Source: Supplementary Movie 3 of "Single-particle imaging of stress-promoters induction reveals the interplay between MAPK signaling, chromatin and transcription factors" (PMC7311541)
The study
The authors use a live mRNA reporter in budding yeast (Saccharomyces cerevisiae, W303 background) to follow transcription from osmostress promoters in single cells exposed to hyper-osmotic shock, a stress sensed by the pathway of the MAP kinase Hog1.

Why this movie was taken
It is the example for one of six promoters compared, pGPD1. The promoter drives an RNA carrying 24 PP7 stem-loops, integrated at the GLT1 locus. PP7-GFP, made constitutively, binds the loops; RNA accumulating where it is being transcribed shows as a bright focus in the nucleus. Single released mRNAs are not detected. Left: PP7-GFP, maximum projection of a Z-stack (six planes, 0.4 µm steps). Centre: Hta2-mCherry, a histone tag marking nuclei. Right: merge, GFP green, Hta2 red. NaCl to 0.2 M is added at time 0. The printed number is minutes (-01 to +26). By the methods, GFP was taken every 15 s and red every minute. 60X objective, 30 °C; no scale bar seen in the frames supplied.

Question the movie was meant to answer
In which cells, and at what times relative to the salt addition, are nuclear PP7-GFP foci visible, and how does their brightness vary?

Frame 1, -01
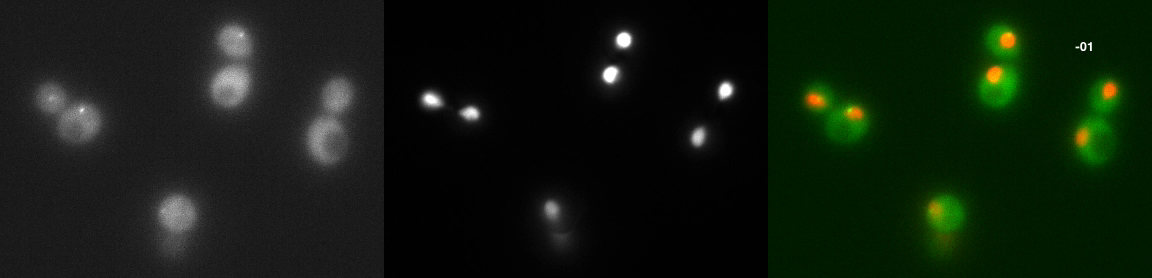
These budding yeast cells carry a reporter for one step of osmotic defence, the transcription of GPD1. Its enzyme, glycerol-3-phosphate dehydrogenase, helps make the glycerol that restores water balance; in other work, cells lacking GPD1 are about as salt-sensitive as cells lacking Hog1 (PMC3986706). From other work, salt activates Hog1, which enters the nucleus and acts with transcription factors such as Hot1 and Msn2/4 to bring RNA polymerase II to osmostress promoters. Here pGPD1 drives a PP7-tagged RNA from the GLT1 locus. Each nascent transcript binds many PP7-GFP molecules, so a focus reports RNA gathered at the gene and its brightness roughly how much is there. The salt will test which cells respond, when and how strongly.

One minute before the salt, the promoter is already active in some cells. The larger cell of the left pair has a clear PP7-GFP focus over its Hta2-marked nucleus, the upper cell of the top pair has one at its nuclear edge, the left pair's smaller cell has a fainter spot, and the bottom cell has a weak one beside its nucleus. The top pair's lower cell and both right-pair cells show no convincing focus, only diffuse, unbound PP7-GFP, which the probable vacuole excludes in the large right-hand cell. This mix fits basal, intermittent transcription, as expected for a gene used in unstressed metabolism, though one frame cannot show bursting. The blurred cell beneath the bottom cell could hide a weak site.

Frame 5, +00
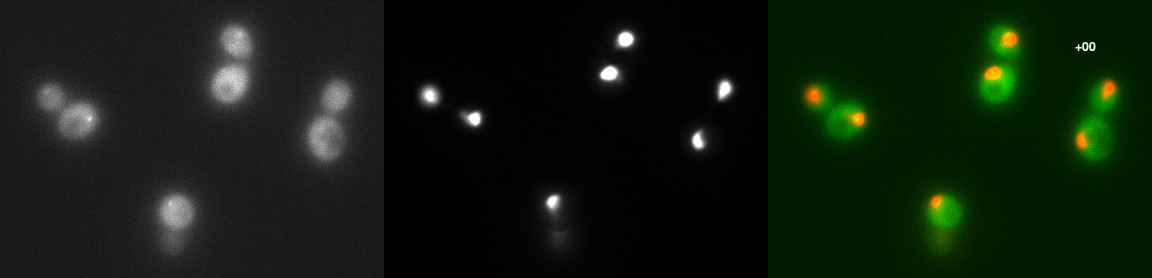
The salt has reached the cells, and they lose water before the promoter clearly responds. With the first +00 image all seven well-focused cells shrink within about 15 seconds, by roughly 8% in radius, and their diffuse PP7-GFP becomes about 15% brighter, as expected when the same protein is packed into less volume. In other work, yeast volume also drops immediately after salt (PMC3835318). A small focus change could add to this step, but it is shared by cells across the field. Several nuclei also look brighter or more compact, which water loss and focus could both explain.

pGPD1 itself is still near its basal level. The left pair's larger cell keeps its PP7-GFP focus, flickering in brightness, the top pair's upper cell keeps a weaker one, and the left pair's smaller cell holds a weak spot. The bottom cell's faint focus becomes easier to see, but its nucleus has also become sharper, so better focus may contribute.

The left pair's nuclei are joined by a faint Hta2 strand and the larger one is compact with a dim tail, so this pair is probably in late anaphase. A very thin strand also seems to join the right pair's nuclei.

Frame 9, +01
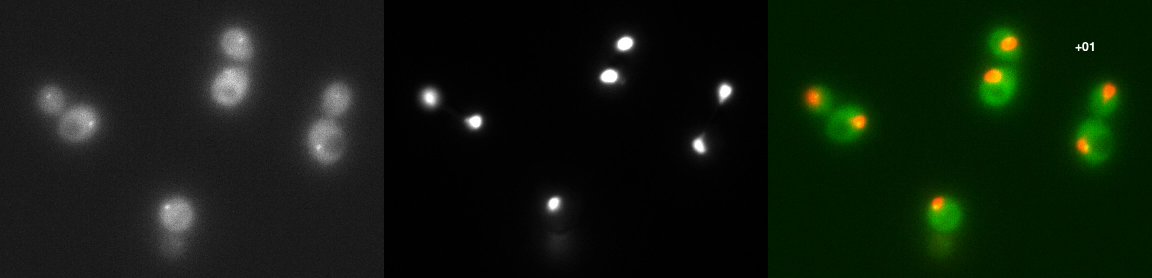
The promoter has come on in a new cell: the large right-hand cell, which had no convincing PP7-GFP focus before, now has one at its nucleus. The focus was barely detectable at first and then brightened over successive 15-second images, so this is more than flicker and suggests nascent RNA building up as more polymerases load. Salt could be the cause, since Hog1 enters the nucleus within a few minutes of salt in other work (peak at 3 minutes in 100 mM NaCl and 5 in 400 mM, PMC3835318), but this cell could also be starting a basal burst. A similar rise in other cells would favour salt. The cells stay near their smallest, about 9% below their starting radius, so the osmotic imbalance is still uncorrected.

The transcriptional response is not general yet. Foci persist in the left pair's larger cell and the top pair's upper cell, and weakly in the left pair's smaller cell, without a clear sustained rise; the bottom cell's focus brightens only in the last image.

The thin Hta2 strand between the right pair's nuclei is now clearer, so they are probably in late anaphase; the new site is therefore active while chromosomes are still separating. The left pair's larger nucleus has lost its dim tail, but a faint strand still runs to its sister, so separation there is not finished.

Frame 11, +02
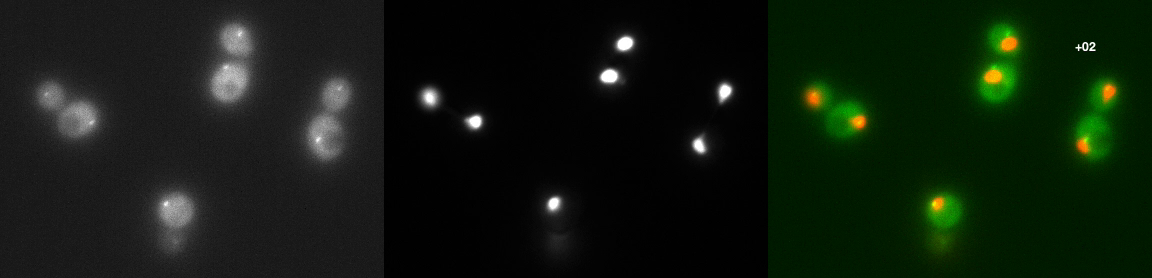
The salt response is now spreading: pGPD1 is switching on or strengthening in several cells within the same minute, which favours Hog1-driven induction over a chance basal burst in the large right-hand cell. The top pair's lower cell, without a convincing site before, develops a PP7-GFP focus at its nuclear edge that strengthens from one image to the next. Its partner's weak focus becomes clearly brighter, as does the bottom cell's, while the large right-hand cell keeps its strong site. The right pair's smaller cell gains a faint spot, so both sides of this dividing pair may now be transcribing.

Arriving polymerases are probably adding nascent RNA faster than finished RNA leaves the gene. The left pair's foci persist without a clear rise, so timing and gain differ between cells.

The Hta2 image looks unchanged although the cells have shifted slightly, so it was probably not refreshed and cannot show whether anaphase advanced.

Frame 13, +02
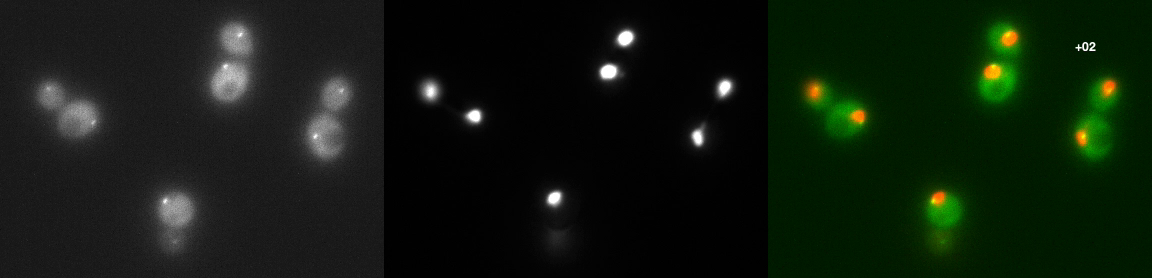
PGPD1 induction is still building over these 30 seconds, with nascent RNA accumulating faster than it leaves in several cells. The PP7-GFP foci of the top pair's lower cell and the right pair's smaller cell each gain about a quarter in contrast over two successive images, and those of the top pair's upper cell and the bottom cell also rise somewhat. The large right-hand cell gains more slowly, so the earliest responder is probably nearing its maximum, where new polymerases balance those that finish. The right pair's smaller cell no longer has just a faint spot, which makes it a real site. The blurred cell beneath the bottom cell now has a distinct point near its blurred nucleus that was absent before salt, so it is probably responding too. The left pair's foci remain modest.

Hta2 has now been refreshed. The right pair's smaller nucleus is rounder, while the larger keeps a tail toward it and a thin strand, so late anaphase continues there without shutting off the reporter. A faint strand also remains in the left pair.

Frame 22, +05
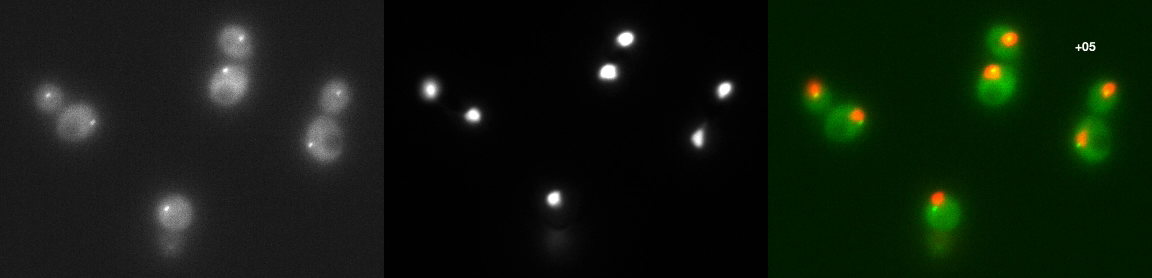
The pGPD1 response has become general and is near its peak: all seven well-focused cells now hold a PP7-GFP focus, and the blurred cell beneath the bottom cell holds one for most of this interval. The main late gain is in the left pair's smaller cell, whose focus nearly doubles in contrast between +03 and +04. The right pair's smaller cell levels off from about +03. Both sides of each dividing pair are therefore transcribing, though with different timing and strength. The top pair, large right-hand cell and bottom cell vary only within flicker, consistent with Hog1 still driving the promoter and initiation keeping pace with the release of finished RNA. The cells are still about 6% below their starting radius, so the stress that would keep Hog1 active is not yet corrected.

The bottom cell's focus appears to leave its nucleus, but the cells shifted while the Hta2 image barely did, so this is probably a registration lag rather than RNA export.

The right pair's thin Hta2 strand is no longer seen, but the larger nucleus keeps a tail toward its sister, so chromatin there has not fully retracted. The left pair's strand is faint but still visible.

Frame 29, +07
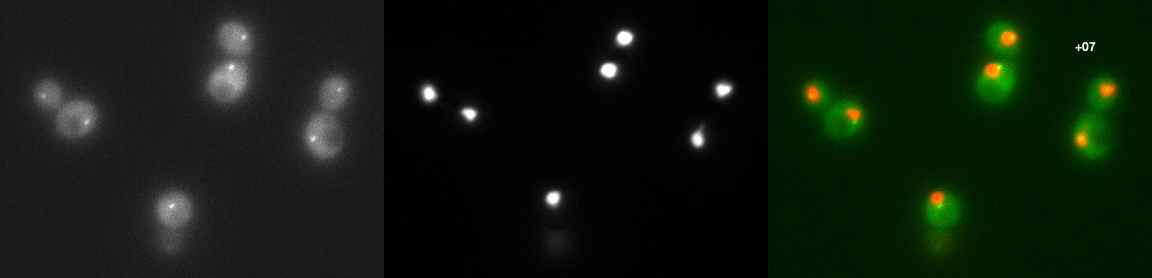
The pGPD1 response holds near its maximum in most cells, with no shutoff, but it is already slackening in the smaller cell of each dividing pair. All seven well-focused cells keep a PP7-GFP focus throughout. The top pair, the bottom cell and the left pair's larger cell vary only within flicker; the large right-hand cell peaks and then dips. The left pair's smaller cell ends about a third dimmer than it began and the right pair's smaller cell is also a little dimmer, probably because fewer polymerases now start there. Elsewhere new polymerases are probably still replacing those that finish, so Hog1 or a factor it recruited is likely still driving the promoter. The foci shift slightly within their cells yet stay at the nuclei, as expected for RNA tethered to a moving gene. In the bottom cell the focus stays at the nuclear edge, which still argues against export.

The right pair's larger nucleus keeps its Hta2 tail toward its partner. The left pair's strand fades from view, and its larger nucleus tapers toward its sister. Late-segregating chromatin, possibly rDNA, could form such tails. In other work Hog1 delays several steps of the cell cycle (PMC4500851), but without unstressed cells this movie cannot show a delay.

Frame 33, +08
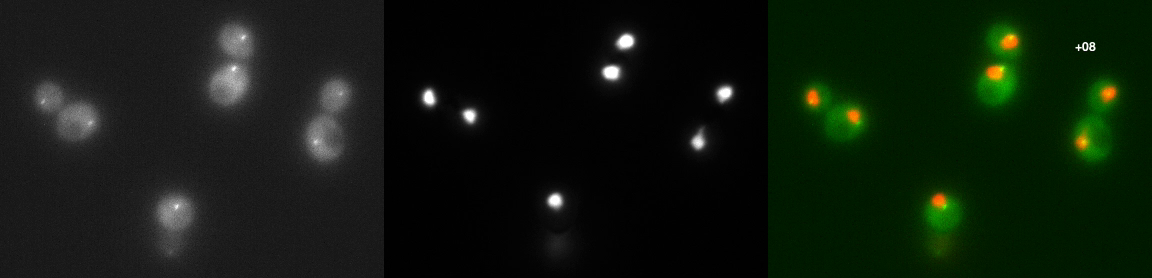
PGPD1 stays on in all seven well-focused cells, so the plateau continues to eight minutes after the salt. The top pair and the bottom cell keep clear PP7-GFP foci, probably because new polymerases still replace those that finish. The large right-hand cell, an early responder, may be weakening: its focus ends fainter than at +07. With its smaller partner still dim, this could be the first drop in initiation, but flicker or a small focus change could explain both. In the left pair's smaller cell, the focus drifts toward one side over successive images while staying at the nucleus, consistent with an active gene moving with its chromatin.

Hta2, refreshed only at the end, shows the left pair's larger nucleus rounder and without its taper. The right pair's larger nucleus keeps its tail, and its sister now has a small protrusion toward it, so chromatin there has probably not fully retracted. Transcription continues regardless.

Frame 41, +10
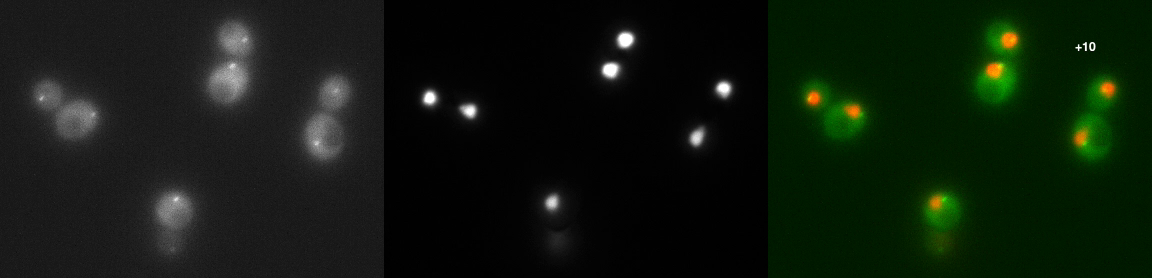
The pGPD1 response has passed its peak, although no site has shut off. All seven well-focused cells keep a PP7-GFP focus, but most are weaker than at +04 to +07 even after allowing for the slow loss of diffuse PP7-GFP: by roughly a fifth in both top-pair cells, a quarter in the large right-hand cell and more in the right pair's smaller cell. The left pair and the bottom cell have changed less, until the left pair's larger cell dims in the last images. The large right-hand cell has settled at its lower level since +08, so its weakening is more than flicker. Initiation is therefore probably easing rather than stopping.

The cells have meanwhile regained most of the size they lost and are now about 2% below their starting radius. Glycerol build-up would explain this, though it is not measured. In other work, Hog1's nuclear timing tracks volume recovery (PMC3835318), so a falling drive on the promoter would fit.

In the large right-hand cell the focus now lies at the nuclear edge facing the probable vacuole; the gene may have moved, or the less frequently refreshed Hta2 image may lag. That cell's Hta2 tail has shortened into a taper, consistent with continuing chromatin retraction. The left pair's larger nucleus tapers toward its sister again.

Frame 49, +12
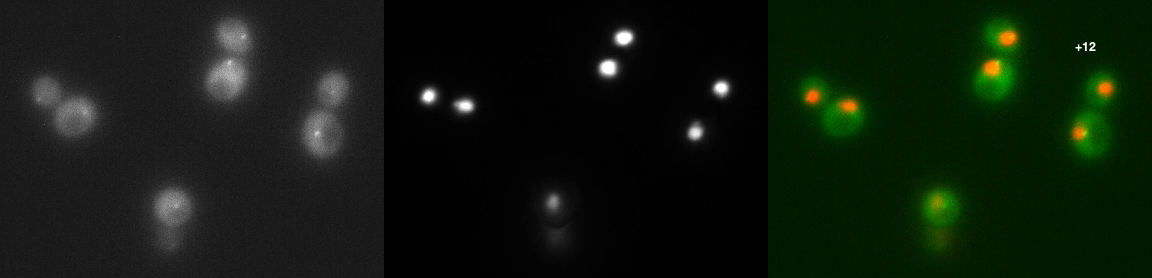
PGPD1 output is now falling clearly in some cells, with others still transcribing strongly. The left pair shows this best: from about +10 the PP7-GFP foci in both cells weaken, the smaller cell's by nearly half, and they end faint. Their Hta2 signals stay bright and diffuse PP7-GFP hardly changes, so loss of focus or bleaching is a less likely explanation. If new polymerases now load more slowly, finished RNA leaves the gene faster than it is replaced. The cells are by now within about 1% of their starting radius, so water balance seems nearly restored; in other work Hog1 activity falls as cells adapt, which would fit, but Hog1 is not seen here.

The bottom cell's focus also fades, but its Hta2 dims abruptly at +11, so movement out of focus may contribute. The top pair's lower cell, somewhat weaker, and the large right-hand cell keep clear sites, and the right pair's smaller cell has only a weak one, at its lowest around +11 to +12.

The large right-hand cell's nucleus loses its taper and rounds up, consistent with chromatin retraction finishing. The left pair's larger nucleus looks elongated at +12, but so does the top pair's upper one, so a slight movement may contribute.

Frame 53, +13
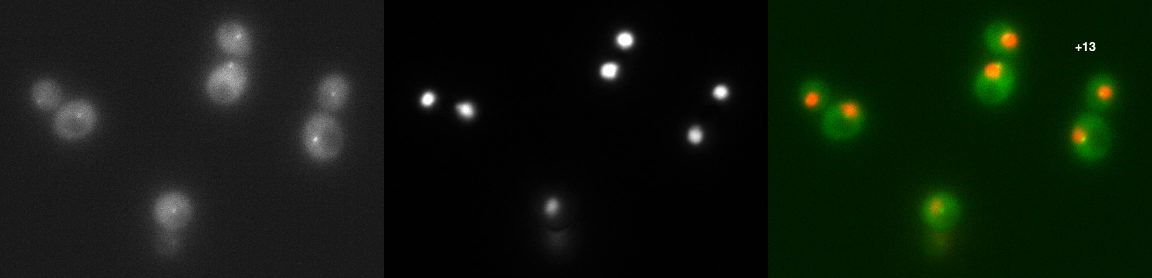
PGPD1 output is now uneven between cells rather than shutting off together, and in the right pair it is rising again. The large right-hand cell's PP7-GFP focus, at the edge of its nucleus, brightens by about a third over this minute and becomes the strongest in the field. Its smaller partner, at its lowest a minute or two earlier, strengthens over successive images. New polymerases are probably starting more often at both genes, so the decline is not one-way. The top pair's lower cell keeps its site but it is fading, and the upper cell's weaker focus varies only within flicker. The left pair's foci stay faint; the larger cell's almost vanishes at the start and then returns weakly, which fits rare initiation. The bottom cell's focus remains visible although its Hta2 is still dim, so poor focus has not hidden the site and its gene is still active.

With Hta2 refreshed, the left pair's larger nucleus and the top pair's upper nucleus are both less elongated. This simultaneous change favours slight movement during the +12 image over a change in chromatin.

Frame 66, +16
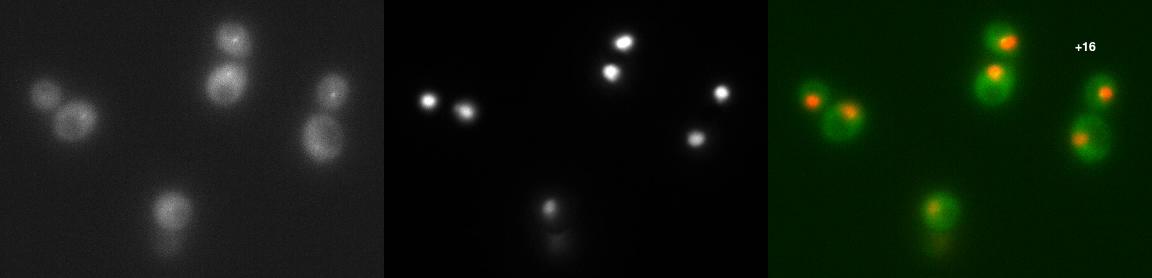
PGPD1 is now shutting down in more cells, and the clearest case is the large right-hand cell, one of the first responders. Its PP7-GFP focus is strong at +13, weakens through +14 and +15 and is barely distinguishable by +16. Most of this loss comes before its Hta2 signal dims, so loss of focus is not the main cause. The simplest reading is that few new polymerases now start, so the remaining RNA finishes and leaves the gene, as expected if Hog1 activity falls with adaptation; the cells have regained their starting radius, but Hog1 itself is not seen here.

Its smaller partner does the opposite. The site that began to strengthen at about +13 is bright by +14 and still clear at +16. This sustained rise suggests renewed initiation, and that shutoff timing is partly set gene by gene.

The top pair's upper cell keeps its site nearly unchanged, while the lower cell's becomes weak. In the left pair the smaller cell's site fades out by about +14 to +15, whereas the larger cell keeps a weak but visible one. The bottom cell fades toward the detection limit, although it remains poorly focused, and the blurred cell's point is no longer seen by the end.

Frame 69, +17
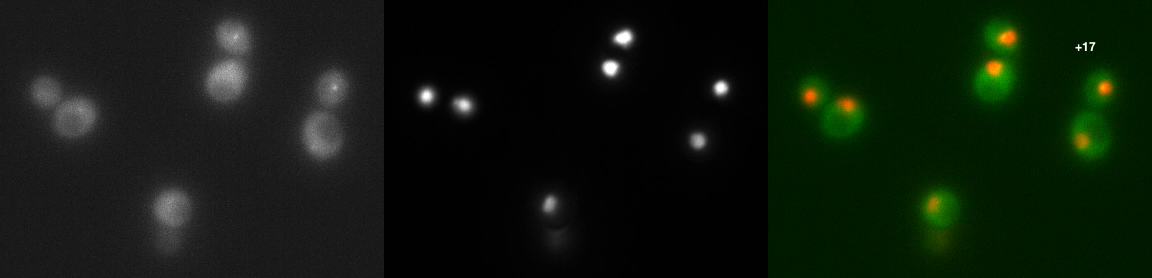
PGPD1 transcription now persists mainly in two cells, as most of the others settle back toward low output. The top pair's upper cell and the right pair's smaller cell keep PP7-GFP foci in every image, varying only within flicker, so new polymerases are probably still starting at these genes. For the smaller cell, several minutes of a distinct site supports real renewed initiation. The large right-hand cell stays without a convincing focus while its refreshed Hta2 remains visible, which strengthens the case for shutoff.

The left pair's larger cell still has a weak site that ends faint, so a few polymerases are probably still finishing there, whereas its smaller sister shows none. The top pair's lower cell has at most traces that come and go; rare initiation or noise could explain them. Because sister and neighbouring cells differ under the same salt, shutoff probably depends on each cell's Hog1 activity and on chance at the promoter.

The large right-hand cell's nucleus has moved slightly away from its sister's, relative to the other nuclei, which probably reflects ordinary repositioning after division.

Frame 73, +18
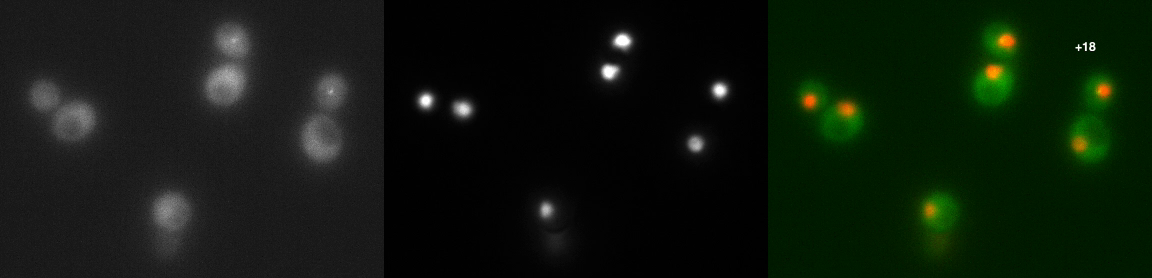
The system has hardly changed over this minute: pGPD1 is still active in the same two cells and quiet or near the detection limit elsewhere. The right pair's smaller cell keeps a distinct PP7-GFP focus in every image. The top pair's upper cell keeps a weaker one, which dips and partly returns within flicker. New polymerases are therefore probably still starting at both genes.

The large right-hand cell shows no returning focus, and the top pair's lower cell and the left pair show no convincing site. This fits a sustained fall in initiation rather than a brief gap between bursts, although a few nascent RNAs could go undetected. The bottom cell also lacks a clear site, and its Hta2, although refreshed, is too dim to rule out poor focus.

The top pair's upper nucleus and the bottom cell's nucleus both look rounder, so slight movement during the earlier image is likelier than a change in chromatin.

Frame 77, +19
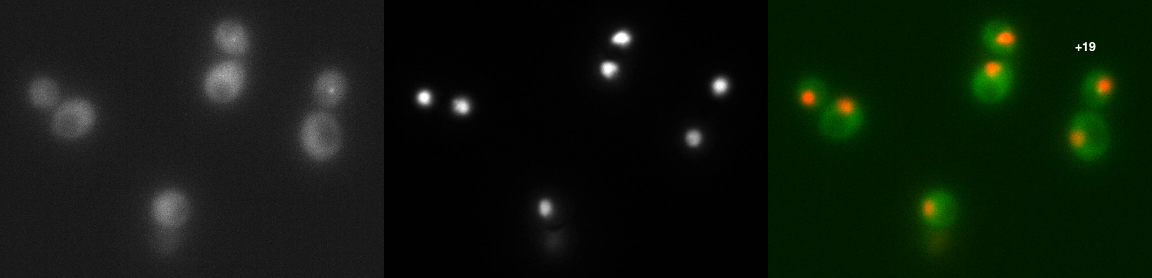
The pGPD1 response has hardly changed over this minute: the gene remains active in the same two cells, and the others stay quiet or near the detection limit. The right pair's smaller cell keeps a distinct PP7-GFP focus in every image, and the top pair's upper cell keeps a weaker one, both varying only within flicker. New polymerases are therefore probably still starting in each.

The smaller cell's site stays at the same edge of its nucleus, including once Hta2 is refreshed at the end. This fits RNA held at the gene near the nuclear periphery, although a maximum projection cannot show its true depth.

The large right-hand cell still shows no returning focus, now for about three minutes, while its nucleus remains visible. That makes a short gap between bursts less likely, though low output could escape detection. Whether its sister's persistence reflects lingering Hog1 activity or basal bursting cannot be told here.

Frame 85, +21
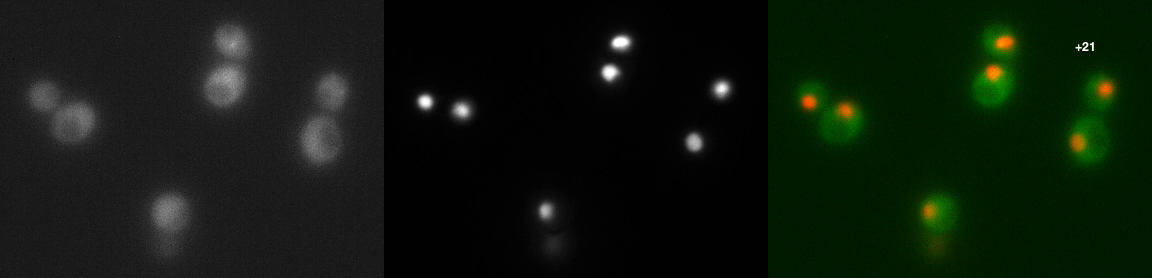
PGPD1 is now shutting off in one of its last two active cells, the right pair's smaller cell. Its PP7-GFP focus is distinct at +19, weakens steadily through +20 and is only a faint, intermittent spot at +21. Its Hta2 signal stays bright, so loss of focus is a poor explanation. The last nascent RNAs are probably finishing and leaving the gene. Because polymerases already on the gene must run to its end first, initiation probably fell before the focus faded. The late renewed activity in this cell was therefore a bout of several minutes, later than its sister's and not indefinite.

The top pair's upper cell still has a weak focus that varies within flicker, so occasional initiation continues there. No site returns in the large right-hand cell, whose Hta2 is now clear, and none is convincing elsewhere. This near-general decline, in cells that have regained their size, fits osmotic adaptation with falling Hog1 activity, although Hog1 is not seen here.

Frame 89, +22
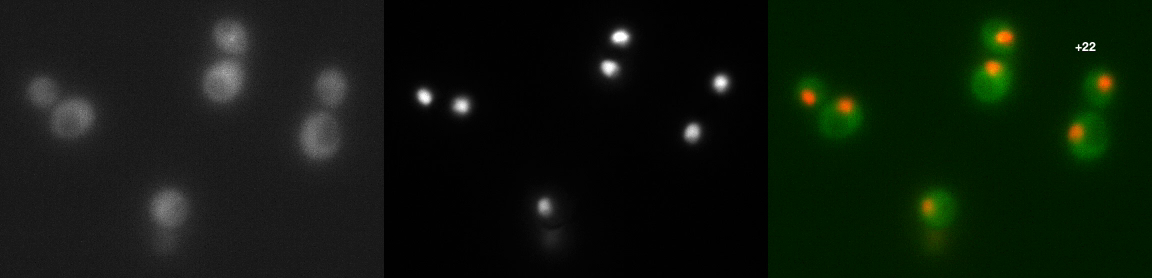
PGPD1 activity has hardly changed over this minute: only the top pair's upper cell still has a convincing PP7-GFP focus. That weak site is present in every image and varies only within flicker, so the faint image at +21 did not mark shutoff and a few polymerases are probably still starting there. It stays at the edge of the nucleus, as expected for RNA held at its gene.

The right pair's smaller cell shows no returning focus while its Hta2 stays bright, which supports the shutoff seen at +20 to +21. Its sister, the left pair and the top pair's lower cell also lack a convincing site, so the decline is sustained. The remaining site could be lingering induction or a return to the intermittent basal transcription this same cell showed before salt; its brightness alone cannot separate them.

Refreshed Hta2 shows the large right-hand cell's nucleus slightly nearer its sister's, consistent with ordinary repositioning.

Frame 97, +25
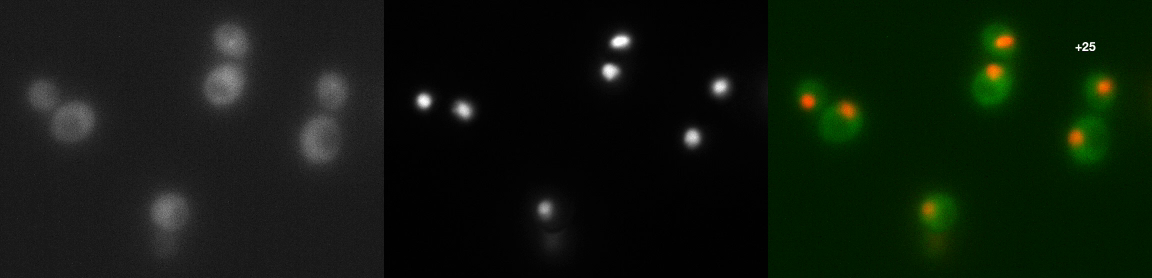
The pGPD1 response has subsided in all but one cell. The top pair's upper cell still has a weak PP7-GFP focus at its nucleus in every image. It dims slightly by +25, but roughly in step with the diffuse PP7-GFP around it, so the amount of RNA at the gene has probably changed little. Measured against that diffuse signal, the site is now close to what this cell showed before the salt. The promoter there may therefore be back at its basal activity rather than shut off, with a few polymerases still starting; lingering induction cannot be excluded.

No focus convincingly returns in the right pair, the left pair or the top pair's lower cell. The right pair's smaller cell has now stayed quiet for several minutes with its nucleus in view, which supports real shutoff. A sustained decline under continued salt, in cells that have regained their size, fits osmotic adaptation, with less Hog1 acting at the promoter, although Hog1 is not seen here.

The left pair's larger nucleus looks slightly more elongated at +25, which slight movement during that image could explain. The top pair's upper nucleus has been elongated for several minutes, so movement alone is a poorer explanation there.

